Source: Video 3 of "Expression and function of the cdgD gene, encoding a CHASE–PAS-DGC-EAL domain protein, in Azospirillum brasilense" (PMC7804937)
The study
The authors examine cdgD in the plant-associated soil bacterium Azospirillum brasilense Sp245. The gene encodes a predicted membrane protein with domains for making and for breaking down the second messenger cyclic-di-GMP. They compare the wild type, an insertional cdgD mutant (12-A), that mutant carrying cdgD on a plasmid (C-56A), and the mutant carrying the empty plasmid (C-40A).

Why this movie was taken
It is one of four movies, one per strain, of cells in liquid under free-swimming conditions. By file order and the supplementary list this one is C-56A: the cdgD::Km mutant with cdgD and its own promoter on the intermediate-copy plasmid pVK100. The match rests on numbering only; no label in the frames confirms it. Single greyscale panel that looks like transmitted light, with no fluorescent marker described; 127 frames, 640 by 512 pixels. The microscope settings, frame interval and scale are not given, and no clock or scale bar is visible.

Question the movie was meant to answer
How do cells of this strain behave in liquid, whether and how they move, and how they are arranged relative to one another?

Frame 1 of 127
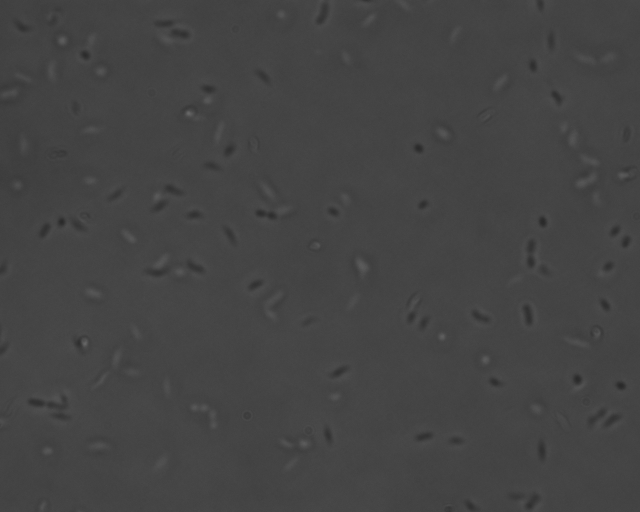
Azospirillum brasilense Sp245 is a plump, rod-shaped soil bacterium that colonises plant roots, and in liquid it swims by rotating a single polar flagellum, too thin to resolve here. In bacteria generally, diguanylate cyclases with a GGDEF domain make cyclic-di-GMP and EAL phosphodiesterases degrade it; high levels usually favour attachment and clumping, low levels swimming. CdgD carries both domains plus a CHASE sensor and a PAS domain, so it could tie an outside signal to this choice, though its sequence alone does not tell which activity dominates. If the file numbering is right, these cells are the mutant with cdgD restored on a plasmid, and the test is whether they swim and associate like wild type.

The population is now mostly dispersed: single short rods point in all directions, with some end-to-end pairs that are probably dividing or just-divided cells. A few cells touch in small groups, including a cluster of about four and a bent chain, but no large flocs have formed. Dark and bright cells probably lie at different depths rather than in different states, and round profiles are probably rods seen end-on, so the cells occupy a volume of liquid. One frame cannot show who is swimming.

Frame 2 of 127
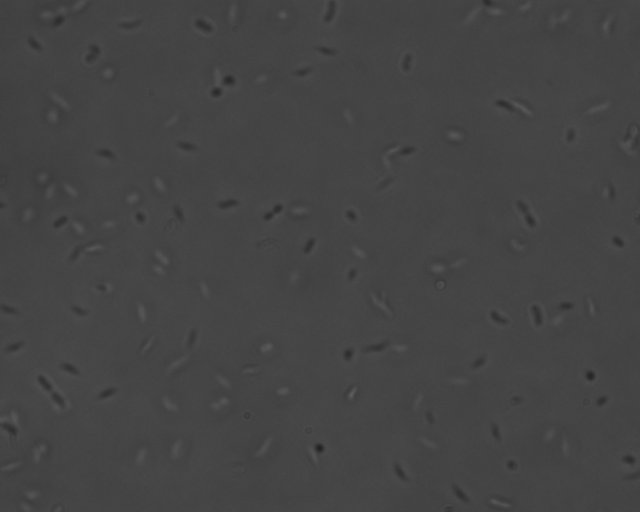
Most of the bacteria swim far enough between these two frames that nearly the whole population is rearranged. Few rods can be matched with confidence, and the matched ones, such as a straight rod and a slightly bent neighbour at mid-depth, shift less than about one body length, all roughly the same way. They are probably non-swimmers drifting in a weak flow, or cells pausing. Because their drift is so small, flow alone is unlikely to have moved the rest; flagellar propulsion is the better explanation, though without a frame interval I cannot give a speed.

The earlier bent chain and four-cell cluster are no longer recognisable in place. They may have swum off, separated, or been chance overlaps at different depths, so they are weak evidence of clumping. End-to-end pairs are still present and large flocs are absent. This fits a mostly motile population, but does not show how CdgD affects cyclic-di-GMP.

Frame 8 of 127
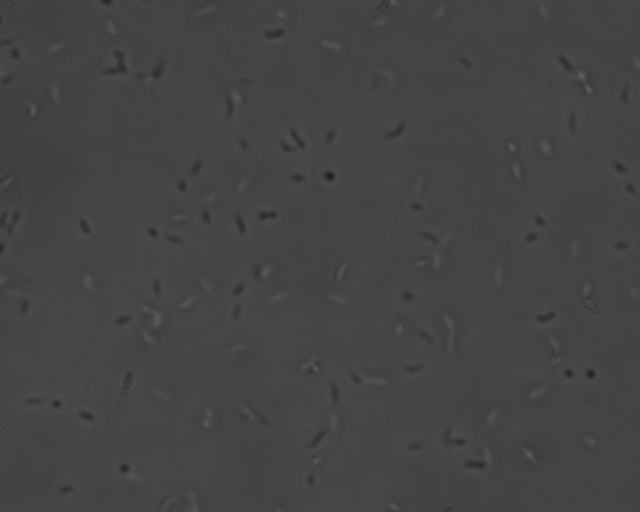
Three kinds of behaviour now separate. Most rods still cannot be followed from one frame to the next, as expected of cells driven by their polar flagella, while a minority drift. Near one side, an end-to-end pair moves about three cell lengths across the whole interval, slowly turning and passing through focus; a single rod above it drifts the same way. The pair stays joined, so it is probably a late division rather than a chance overlap.

A third group resists the drift. A constricted pair near mid-field holds its position but points in different directions, a short rod near the opposite edge does the same, and a round, end-on cell below that rod barely moves. They are probably held to the glass, the pair and the rod pivoting and the round cell standing on its pole. In *A. brasilense* the polar flagellum is thought to mediate a first, reversible step of adsorption to roots (PMC8100600), and something similar could act on glass.

Other small groups form and vanish within a frame or two, suggesting passing contacts rather than stable clumps. Nothing here isolates the contribution of CdgD.

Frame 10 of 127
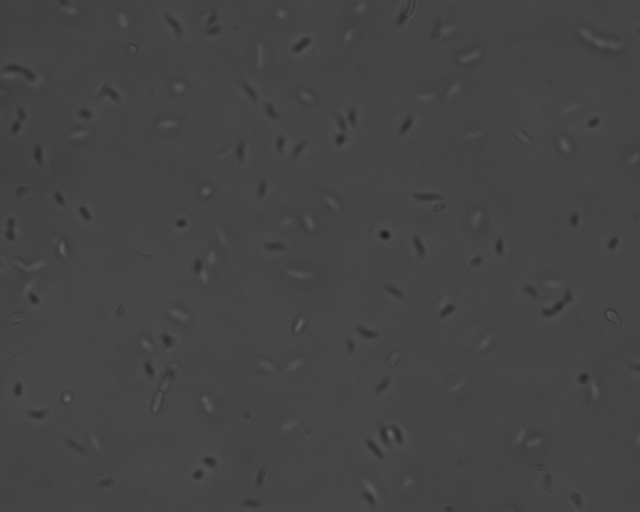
Swimming continues to mix the population: in each step most rods leave too few clues to be matched, while non-swimmers show the background flow. The end-to-end pair near one side keeps drifting the same way, still joined and slowly turning, and an oval cell on the opposite side drifts in the same direction but less far. Their difference probably reflects depth, since flow slows near glass.

The round, end-on cell below that oval one stays within less than a body length despite the flow, which supports pole-first attachment; one of two round profiles there has gone. The constricted pair near mid-field turns to a new heading at its usual spot in frame 9 and is missing in frame 10. It has kept that spot since the first frame while other cells drifted past, so it was probably tethered and has now let go, as a reversible first attachment would allow.

A three-cell group present at the start disperses, while bent chains appear elsewhere. These could be brief contacts, overlaps at different depths, or short chains of undivided cells; no large floc forms.

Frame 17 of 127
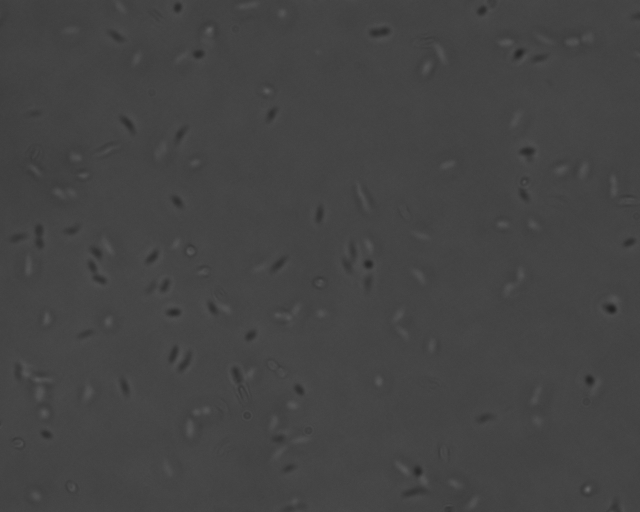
Motile cells keep turning the population over, and cells moving only with the flow now set a clearer baseline for it. A dark rod near the top and the end-to-end pair seen earlier near one side, now in the lower part of the field, travel about the same distance, roughly three to four cell lengths, in the same direction and in small, fairly even steps. The pair stays together while it turns, so its cells are probably joined, perhaps by unfinished division. Most other rods still cannot be matched between frames, which fits flagellar swimming.

A second end-to-end pair, newly arrived at that side, follows the drift until the last step, when it lies about a body length back; it may have moved under its own power. The round, end-on cell opposite stays put, again favouring pole-first attachment, and the short rod above it also keeps its spot while taking a new heading at nearly every frame, as a cell tethered at one point would.

An S-shaped group appears for one frame and is gone, and a cluster of about four near mid-field is new. Neither shows lasting adhesion.

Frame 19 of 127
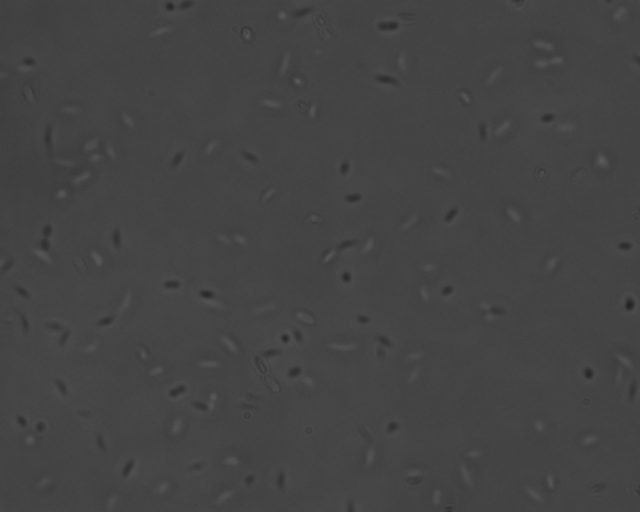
Swimming again reshuffles most of the population in two steps, while a few passive cells follow the flow. The end-on cell beside the drifting oval stays within about its own width, as a cell held by its pole would. The oval shifts about a body length and the dark rod near the top about half that, both in the same direction, perhaps because they lie at different distances from the glass.

The elongated group in the lower field drifts the same way. As it comes into focus it shows two rods meeting at a narrow neck and keeping that arrangement, so these are most likely daughter cells whose septum has not finished separating, rather than two cells stuck together.

The end-to-end pair near the opposite side takes only small, even steps, which favours passive drift over the burst of swimming I suggested earlier.

The four-cell cluster near mid-field breaks its pattern at once: three dark cells lie nearby for one frame, then they too are gone. This looks like crossing swimmers, not cell-to-cell adhesion.

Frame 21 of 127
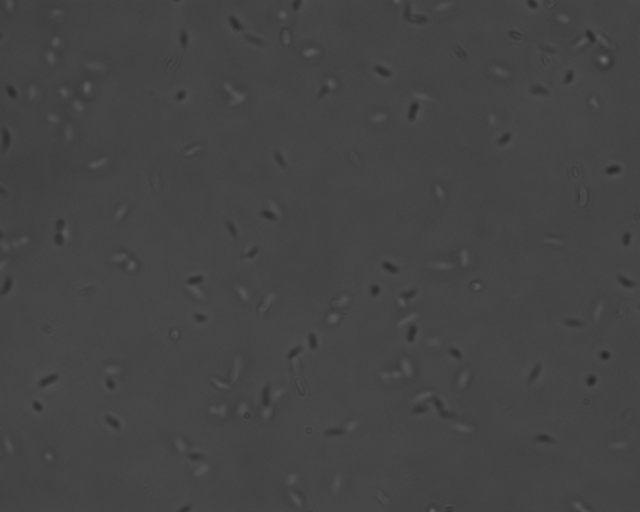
The swimmers remix almost completely at each step, while two non-swimmers share one motion. The dividing pair in the lower field and the dark rod near the top both advance in the same direction, each taking a longer step and then a shorter one. Such matched steps are expected if the surrounding liquid carries both, and unlikely if each drove its own flagellum. The pair keeps its narrow neck while slowly turning, so the daughters remain joined.

The pair near one side drifts the same way but less far, probably because it lies in slower liquid. The end-on cell opposite stays within about its own width, still consistent with pole attachment, though a second round profile now lies beside it. I can no longer match the neighbouring oval with confidence.

A third rod lines up with the dividing pair for one frame, then is gone. A branched group of about five cells is new at the end of the interval, and a rod now meets the dark one near the top; neither has lasted long enough to show adhesion.

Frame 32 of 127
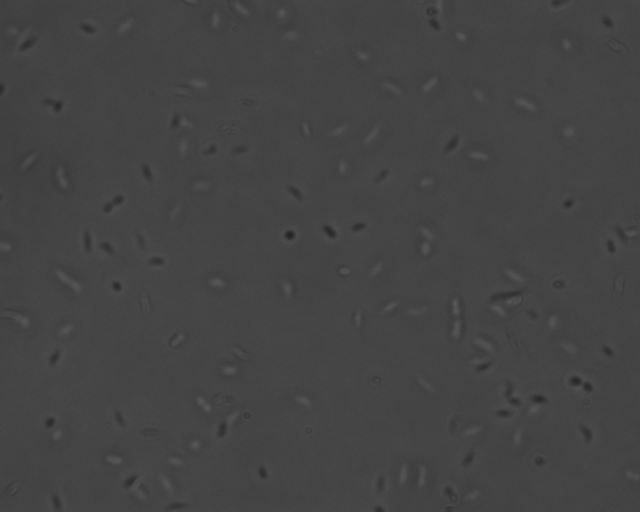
The joined daughter cells give the best test yet of whether passing contacts make *A. brasilense* stick. Their pair keeps its narrow neck as it drifts about four pair lengths, turning slowly and passing through focus. Other rods surround or overlap it at one point to form a branched group, but it emerges alone. Crossing swimmers or cells at different depths explain this better than adhesion.

The pair near one side also stays joined but drifts only about a third as far in the same direction, as expected in slower liquid. Two cells on the opposite side do not join this drift, so the liquid, not the stage, carries both pairs. One is the end-on cell, which wobbles within about a body length; the other is the short rod above it, which keeps circling about one spot with a new heading at almost every frame. Both are probably tethered to the glass. Whether a flagellar motor or Brownian jostling turns the rod cannot be told without the frame interval.

The five-cell group is gone almost at once, and a snaking chain also vanishes. A new dark cluster at the end has not yet proved stable. Most rods remain unmatchable, as in a swimming population. I can no longer follow the dark rod near the top with confidence.

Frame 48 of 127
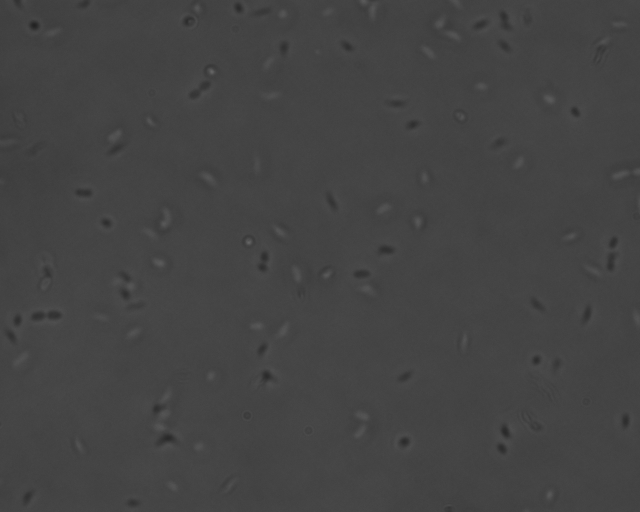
Three cell pairs now stay joined while they ride the flow, and a surge in that flow moves them together, which points more strongly to passive carriage and unfinished division than to sticky contact. Around frames 39–43 the necked pair, the side pair and a newly seen waisted pair all shift strongly toward the same edge of the field, fast at first and then slowing. The necked pair covers about one and a half of its own lengths in one step, where about a quarter was usual, yet none of the pairs comes apart. Cells held in place do not shift, so the liquid surged, not the stage.

Over the whole interval the necked pair travels about six pair lengths to the field edge, and the side pair about two-thirds as far. Its relative drift was only a third before, so its slower liquid was not a fixed condition; the flow changed, or the pair moved to another depth. Several rods crowd the side pair partway through, yet it soon travels alone. The dark cluster has gone too, and a new zigzag group in the lower field is untested.

The end-on cell leaves its place around frame 37, so that attachment was temporary, but the turning rod above it keeps its spot until the end of the interval. An oval cell in the lower field has settled at a new spot since about frame 32 and turns there too. Most other rods still reshuffle, as swimmers would.

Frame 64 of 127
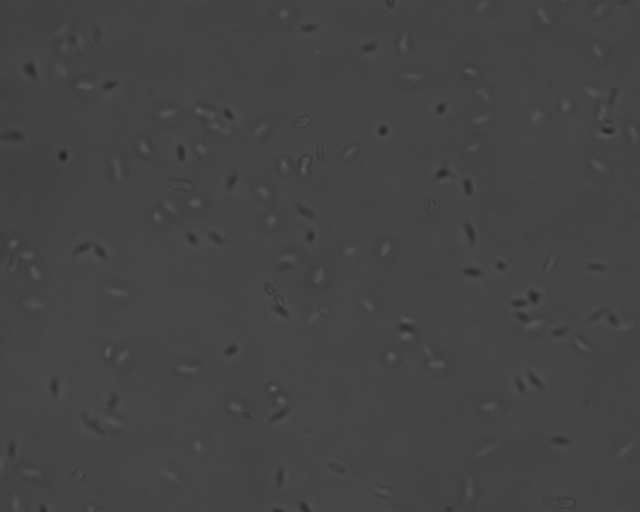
The joined pairs behave as single passive bodies carried by the liquid, while free rods around them keep swimming. Near the field edge, one pair travels about eight pair lengths to mid-field, turning repeatedly and coming into focus as two distinct cells meeting pole to pole. They never part, which favours incomplete daughter-cell separation over a passing contact. It advances slowly at first, then faster, perhaps because it reaches faster liquid or the flow changes. Two other short pairs, higher in the field, drift the same general way by a similar distance in the first half, as a shared flow would make them do; I cannot follow them confidently to the end.

Other cells resist that flow. The oval cell in the lower field keeps its spot throughout while turning from frame to frame, as if tethered at one point. An out-of-focus rod near mid-field stays from about frame 49 with an almost constant heading, as if held more rigidly.

Two or three rods crowd the long-tracked pair early on and soon leave; a rod beside it now may be another encounter. The zigzag group is gone, and a new cluster of about four cells remains untested. Brief crowding without floc growth still describes this population, but does not reveal CdgD's effect.

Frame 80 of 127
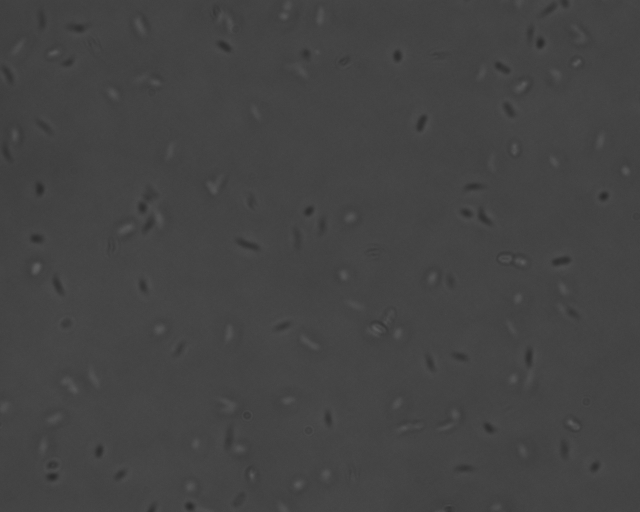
The joined pair is again the clearest passive passenger among swimmers. It travels about eight pair lengths from mid-field in the same general direction as before, turning as it goes, and still shows two cells meeting pole to pole across a narrow waist. A small round profile, probably a single cell seen end-on, covers a nearly equal distance along a similar course for much of this interval. The oval cell in the lower field and another out-of-focus cell near the side keep their spots meanwhile, turning without advancing, so a shared flow past tethered cells explains the drift better than propulsion or a moving stage.

The rod beside the pair at the start soon leaves, and others come close later without staying, so that was another passing encounter. The four-cell cluster has also dispersed. A bent chain forms and disappears, while a new loose group and a V-shaped pair at the end remain untested.

Most free rods still cannot be matched, as expected of swimmers. The pair's persistence favours incomplete daughter-cell separation, but without a division or separation seen, strong pole-to-pole adhesion remains possible.

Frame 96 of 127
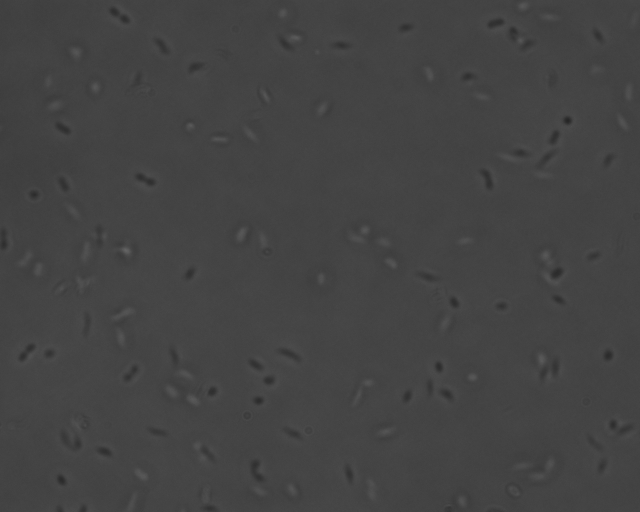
Swimming again dissolves every loose grouping, while joined pairs keep arriving and leaving with the flow. The long-tracked pair moves about four pair lengths in its old direction, still pole to pole, briefly meets another cell near the field edge, and is carried out across that edge at about frames 86–87. It was never seen to separate, so incomplete division remains the favoured but unproven explanation.

A second, waisted pair in the lower field replaces it as a flow marker: over the last few frames it goes roughly two pair lengths the same way, turning but staying joined. Several similar two-lobed cells are now in view. That suggests constricted, late-division cells are common here, although fresh arrivals by swimming and drift could explain the higher count without new divisions.

The loose group and V-shaped pair have gone, and a bent chain of about four cells appears midway and vanishes just as fast. The two tethered cells near the side and in the lower field still hold their spots. This population still mixes without flocculating; CdgD's part needs the other strains.

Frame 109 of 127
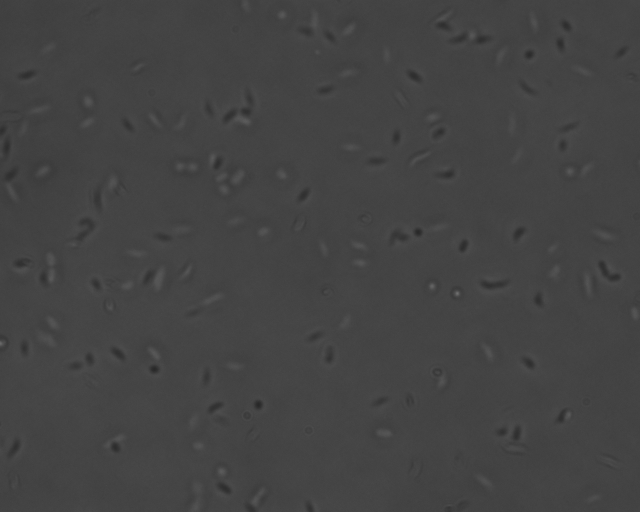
Swimmers still remix within each step, and the waisted pair in the lower field remains the best passive marker. It fades to a faint two-lobed outline as it changes depth, then reappears dark, having gone roughly nine of its own lengths in the old flow direction. It can be followed through almost every frame, with one crowded stretch near the end where the match is less sure. The tethered oval cell in the lower field stays at its spot meanwhile, so the liquid carries the pair. The pair again stays joined, as expected of daughters with an unfinished septum, though no separation is seen.

Fewer waisted pairs stand out now than at the start. The earlier high count was therefore probably a passing mix of arrivals and focus, not a lasting rise in dividing cells.

A curved group of about three and then a tighter cluster appear nearby, but both are gone by the end. The new bent chain and small groups are untested, so contact still leads to no visible floc growth.

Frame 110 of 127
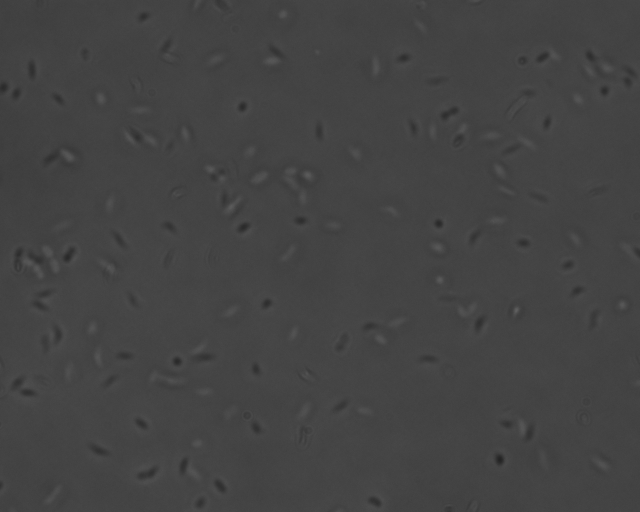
Swimming breaks up the latest groupings within a single step, so the bent chain and small groups left untested last time now also look like brief crossings or overlaps at different depths. The hooked chain and the V-shaped pair on the opposite side are both gone, and most free rods cannot be matched, while the tethered oval cell in the lower field stays put. Flagellar propulsion still explains this better than the slow flow.

A two-lobed cell in the lower mid-field shifts by about one cell length and keeps its waist, as a joined pair carried by the liquid would, but one step is too little to be sure.

About six cells now crowd near one side, and a looser group of about four lies nearer mid-field. Neither has yet lasted long enough to show adhesion, and nothing here isolates CdgD's role.

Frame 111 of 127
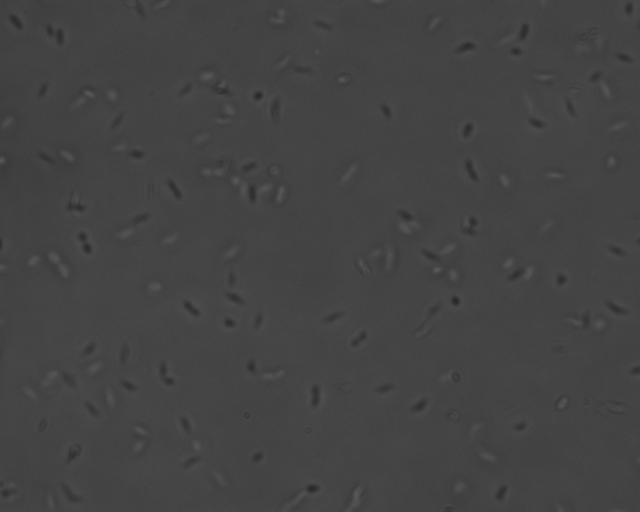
Within one step the swimmers break up the crowd of about six cells near one side, so it too looks like a brief encounter rather than the start of a floc. One out-of-focus, end-to-end pair in that crowd probably remains, shifted by less than half a pair length and still joined, while the rods around it are gone. If the match is right, the same place holds both kinds of association: a lasting pole-to-pole link, probably an unfinished division, and passing contacts that do not hold. A dark, narrow-waisted pair now beside it cannot be traced to an earlier cell.

The two-lobed cell in the lower mid-field probably takes another step of about one cell length and keeps its waist, which strengthens its reading as a joined pair drifting passively.

The looser mid-field group has lost its pattern. About five cells now lie close by, but their arrangement differs, so they may be newcomers or overlaps at different depths and do not demonstrate adhesion.

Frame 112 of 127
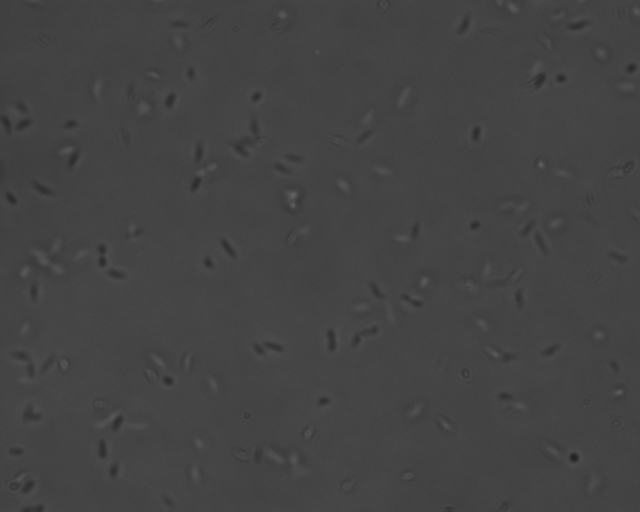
The swimmers disperse the loose mid-field group of about five in this step, so it is best read as passing cells or overlaps in depth, not adhesion. By contrast, the dark, narrow-waisted pair near one side can probably be followed: it shifts about one pair length and turns slightly, with both cells still joined at the neck. A lone rod near the top and the two-lobed cell in the lower mid-field also seem to shift the same general way, but less far, as passive bodies at different depths in a weak flow might.

The two-lobed cell now forms a bent group with another rod, probably a new contact or overlap. The out-of-focus pair near the side is crowded by other cells, so its match is less certain. A round, end-on cell in the upper field hardly moves but tilts into a short oval, perhaps pivoting on a held pole, though one step cannot show attachment. Fresh clusters remain untested.

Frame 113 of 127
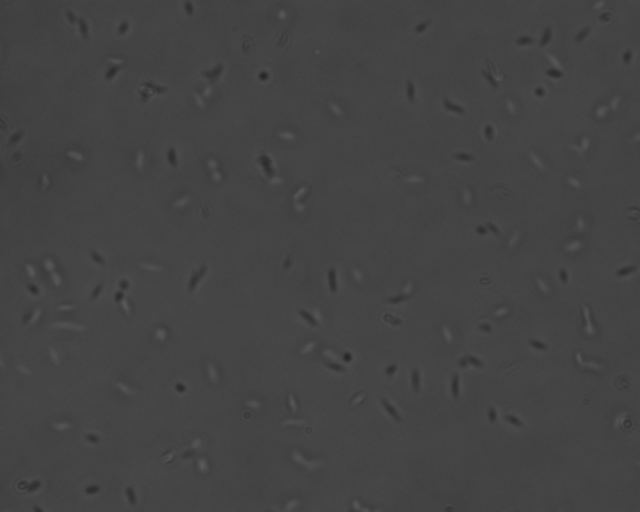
Flagellar swimming again clears the passing contacts, while the pole-to-pole link holds. The dark, narrow-waisted pair near one side advances more than one and a half of its own lengths and turns slightly, its two cells still meeting at the neck. The rod lying beside it has gone and a different, out-of-focus rod now touches one end, so this pair changes neighbours without gaining any. Daughters with an unfinished septum remain the likeliest explanation, though strong polar adhesion would look the same.

The out-of-focus pair in the nearby crowd shifts about half a pair length, now showing two separate lobes with fewer cells around it. The two-lobed cell in the lower mid-field drops its neighbour as the bent group separates, and goes on about one cell length, still waisted. These two move less far than the dark pair and on different headings from it, so one shared flow no longer accounts easily for the dark pair; it may be swimming.

The end-on cell in the upper field is no longer at its place, and the nearest round profile lies over a cell width away, which weakens my suggestion that it was held by a pole.

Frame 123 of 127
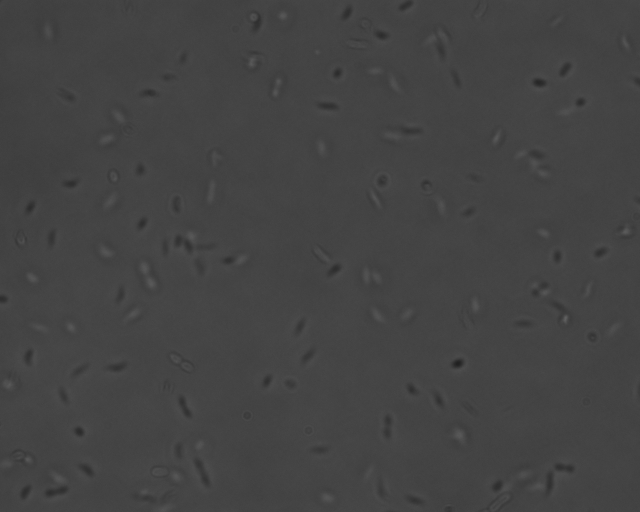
The dark, waisted pair now looks like two joined cells that are swimming. It can be followed at every frame along a curved path, ending about five of its own lengths from its start after covering roughly eight to nine. It turns from one heading to nearly against the flow and leaves at the field edge with its long axis roughly along its course. Its steps are uneven, from about half a length to one and a half. The out-of-focus pair beside it moves about three pair lengths the other way, still two-lobed, and a small round cell lower down drifts that way too for the first half, as passive bodies in one flow would. I therefore correct my early reading of the dark pair as a passive passenger: a flagellum on one or both daughters probably drives both before they separate.

Other rods crowd the drifting pair early and then leave, so contact again does not hold. A new cluster of about five cells nearby is untested. A sharply focused, constricted pair elsewhere fits late division, though no separation is seen. One short, dark cell in the upper field appears around frame 117 and then keeps its place, so it may have just attached.

